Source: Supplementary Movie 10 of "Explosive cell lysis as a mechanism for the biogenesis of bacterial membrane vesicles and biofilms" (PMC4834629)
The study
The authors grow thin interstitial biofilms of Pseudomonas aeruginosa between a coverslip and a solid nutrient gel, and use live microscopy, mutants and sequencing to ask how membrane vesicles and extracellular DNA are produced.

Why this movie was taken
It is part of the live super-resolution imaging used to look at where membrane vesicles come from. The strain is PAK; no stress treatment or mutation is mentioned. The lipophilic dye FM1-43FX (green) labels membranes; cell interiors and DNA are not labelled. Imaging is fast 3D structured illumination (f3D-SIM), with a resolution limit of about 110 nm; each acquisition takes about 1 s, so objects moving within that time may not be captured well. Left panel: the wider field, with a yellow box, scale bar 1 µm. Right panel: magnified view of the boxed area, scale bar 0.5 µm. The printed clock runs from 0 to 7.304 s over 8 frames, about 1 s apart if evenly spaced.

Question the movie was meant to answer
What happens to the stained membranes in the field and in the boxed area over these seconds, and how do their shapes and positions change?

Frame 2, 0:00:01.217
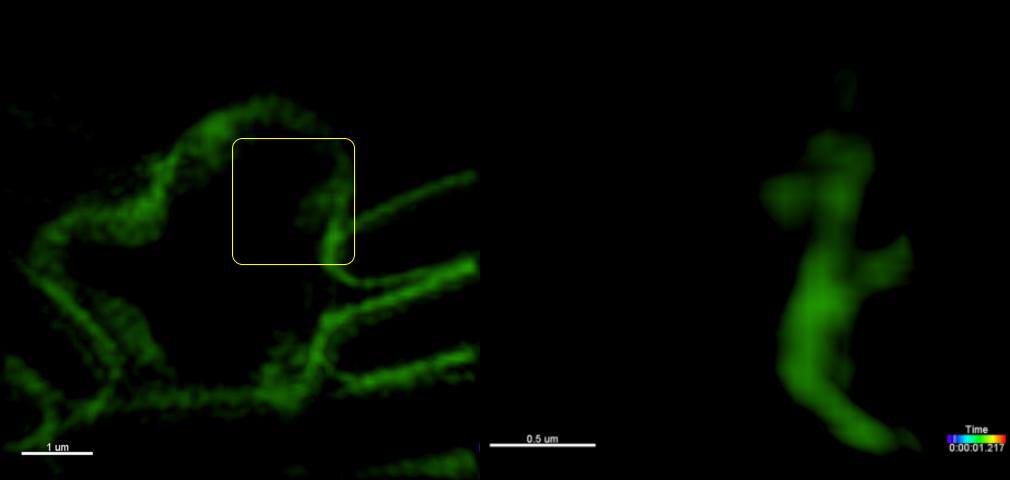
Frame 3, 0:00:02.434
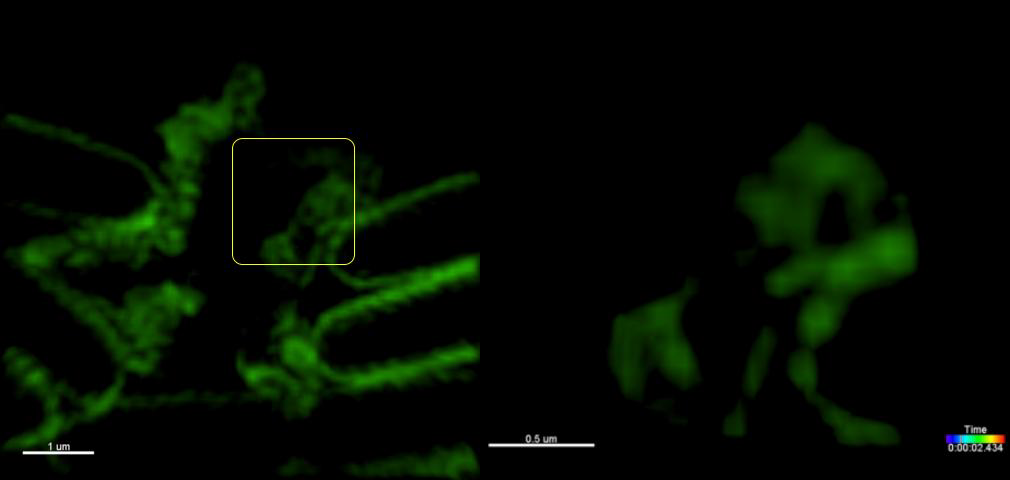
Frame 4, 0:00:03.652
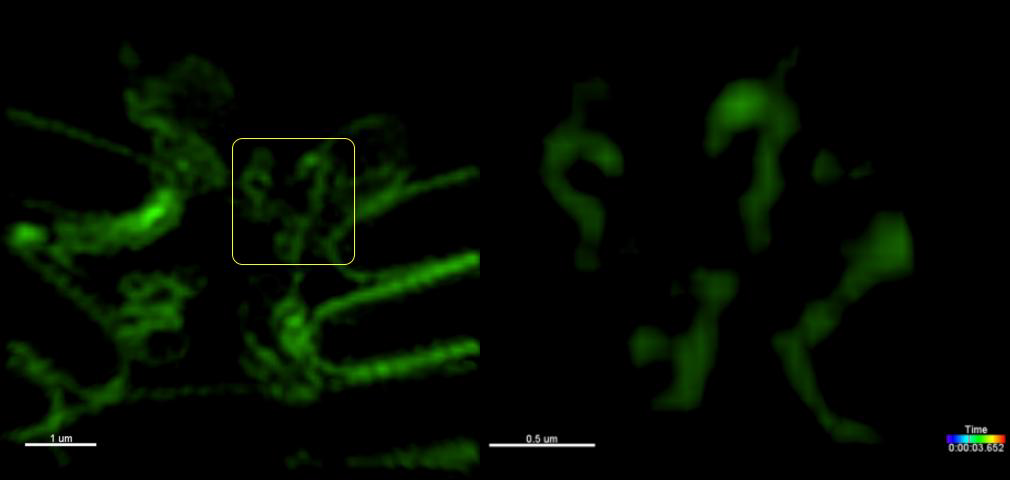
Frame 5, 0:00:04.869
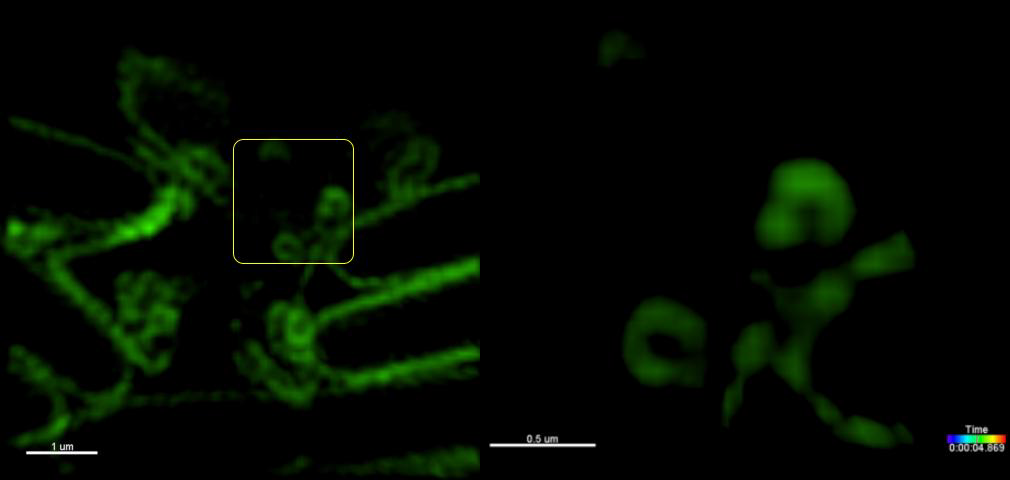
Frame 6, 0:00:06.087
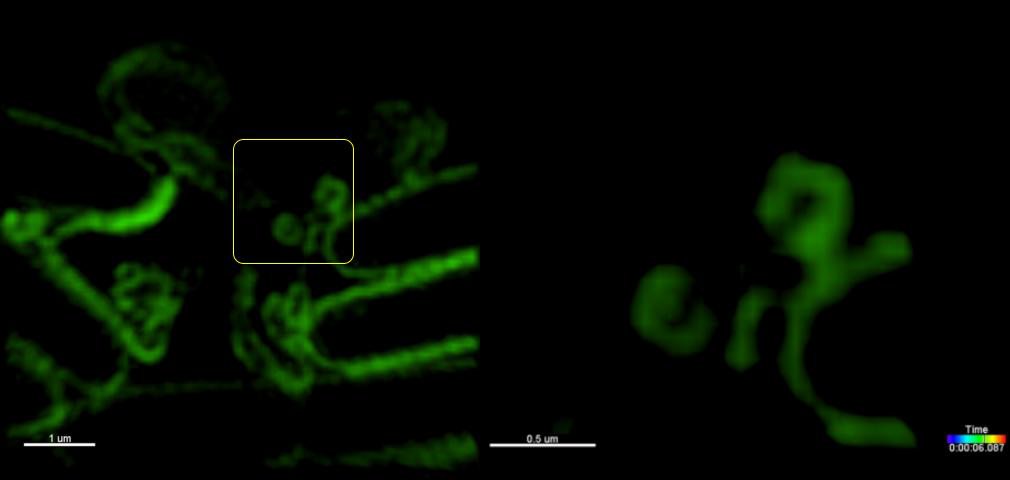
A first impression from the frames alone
Burst membrane is driven into the corner between two neighbours and stays as a smooth V-shaped coat instead of vesiculating. Seen: at 1.217 s the burst cell's contour pushes left into the wedge between the two left-hand rods, a space it did not fill at 0 s. From about 4.869 s a bright, smooth V lines that wedge: a band about 2 µm long under the upper-left rod and a brightened flank on the lower-left rod, meeting at a bright apex. It stays smooth to 7.304 s while membrane elsewhere forms loops and rings. Inference: the dead cell's membrane may spread over living neighbours as a flat sheet, by adhesion, hemifusion or fusion with their outer membranes. That would be a fate for lysis debris other than vesicles and a possible route for direct transfer of lipid, LPS or outer-membrane protein between cells. The band also contains the rods' own envelope, so the share that is debris is unknown.

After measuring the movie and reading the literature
Burst cell's membrane lines some neighbours
When one bacterium explodes, part of its membrane is pressed within seconds against two of the five cells it touched as a smooth bright lining that does not visibly round up into vesicles before the movie ends; whether it fuses with them is untested, and other neighbours are left bare.

What cannot be tested comes first: no donor label, z-stack or electron tomogram exists here, so fusion, transfer and the number of layers stay open.

A swollen Pseudomonas cell bursts between neighbours. The paper follows fragments that curl into vesicles in a small box on the right. The first reader looked left, where debris seemed to line two rods as a smooth V. That V is real, on 2 of the 5 neighbours the round cell touched.

Before the burst the wedge between these rods is empty (signal 12); 1.2 s later it holds membrane (32,044). The wedge also closes on the debris, from about 1.6 to 0.9 µm by frame 4, as the upper-left rod moves 0.6 µm.

The strongest evidence is one interval on one rod. At 4.9 s the upper-left rod's thin wall and a separate sheet are 0.3-0.37 µm apart. At 6.1 s one brighter band sits at the wall's position. The lower limb is weaker evidence: it rises 2.4-fold after frame 4, but frame 4 is a dip and the late value is only 1.3-1.4 times that of frames 2-3. From 6.1 to 8.5 s both limbs are about as even as, or slightly rougher than, ordinary walls, although the lower one ends in a tangled lobe.

The other neighbours speak against a general rule. The bottom cell loses nearly all signal at its contact (1394 to 147), the upper-right rod ends with a thin wall near rings, and the middle-right pole holds a tangle.

In Movie 9, 1 of about 5 touching rods shows the clearest gain: its facing flank doubles while its far flank does not change. Near-saturation hides whether this is smooth. Other neighbours there are patchy, and one loses signal at its former contact. Many vesicles form too.

Brightness cannot count layers: membranes merely touching before the burst read up to three times their sum, and the band equals an ordinary facing pair. A flattened sac or vesicles crushed below 110 nm would look alike. Movie 8's debris between rods is beaded.

Fusion has no support beyond smoothness and closeness. One rod in Movie 8 leaves a debris cap behind, which argues against it only by analogy. I favour apposition.

The source paper is the nearest work: vesicles rest on a neighbour, stay tethered or are squashed. I found no flat lining in the passages read, and Fig. 6b crops it out. Vesicle incorporation and outer-membrane exchange are known elsewhere by other routes. What is left is a modest, real detail, mainly from one event.

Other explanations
The probabilities overlap between 1 and the favoured reading.
1. Flattened sac or squashed vesicles rather than a sheet (about 0.35). For: band width 0.24 µm; the Movie 8 caption says MVs are squashed between abutted cells; that band is beaded. Against: the V is as smooth as many plain walls and its upper limb comes from a visible sheet.
2. The rods' own walls coming into focus, tilting or touching (about 0.12; higher for the lower limb alone). For: rods move 0.6 µm; contacts are super-additive; the band equals a facing-wall pair, the reader's own refuting condition; the lower limb's dip at frame 4 suggests focus or motion changes there. Against: a separate sheet joins a dim rod wall; opposite wall unchanged in Movie 9.
3. Hemifusion or fusion (about 0.07). For: smoothness and close apposition only. Against: the gain stays on the facing flank, though outer-membrane components may diffuse slowly; 1 rod leaves debris behind. The dye labels all membranes, so fusion is untested rather than excluded.
4. Display scaling, bleaching or saturation in Movie 10 (under 0.03): reference walls vary only 0.81-1.19 and V pixels are unsaturated.

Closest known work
Nearest: PMC4834629 (source; opened by keyword). Same movie and event; MVs rest on a neighbour, stay tethered, or are squashed between cells. Left as new: a smooth flattened lining on 2 of 5 neighbours, with a sheet seen joining a rod wall on 1.
PMC8289217 (opened by keyword): 3D-SIM of phage-lysed E. coli, fragments quickly form persistent circular MVs; no neighbour coating in the passages read.
PMC11509992 (opened by keyword): Proteus OMVs transfer O antigen to other cells by ELISA and blot; purified vesicles in bulk, not lysis sheets.
PMC3721248 (opened by keyword): Myxococcus outer-membrane fusion between living cells with lipid and protein transfer; TraA-dependent, with the donor labels missing here.
PMC12262302 (opened by keyword): moenomycin-treated Myxococcus fuse outer membranes into lattices; living round cells.
PMC8529241 (not opened; abstract only): explosive lysis and O-IMVs in Shewanella.

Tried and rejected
Counting bilayers from brightness: rejected, contacts at frame 1 read about 1.3 to 3 times the sum of their walls. Summed-polygon membrane budget: not used, 2D signal is not conserved. Lining 'set by where the burst cell touched': dropped, because the bottom contact is lost. Lower-limb 2.4-fold rise as stand-alone evidence: weakened, since frame 4 is a dip. Movie 9 smoothness (0.01): not used, near saturation. The first Movie 9 line on the lower-right rod missed it before the burst and was redrawn on the contact segment; the before and after segments differ. Frame 2 rod outlines: the upper-left rod nearly vanishes.

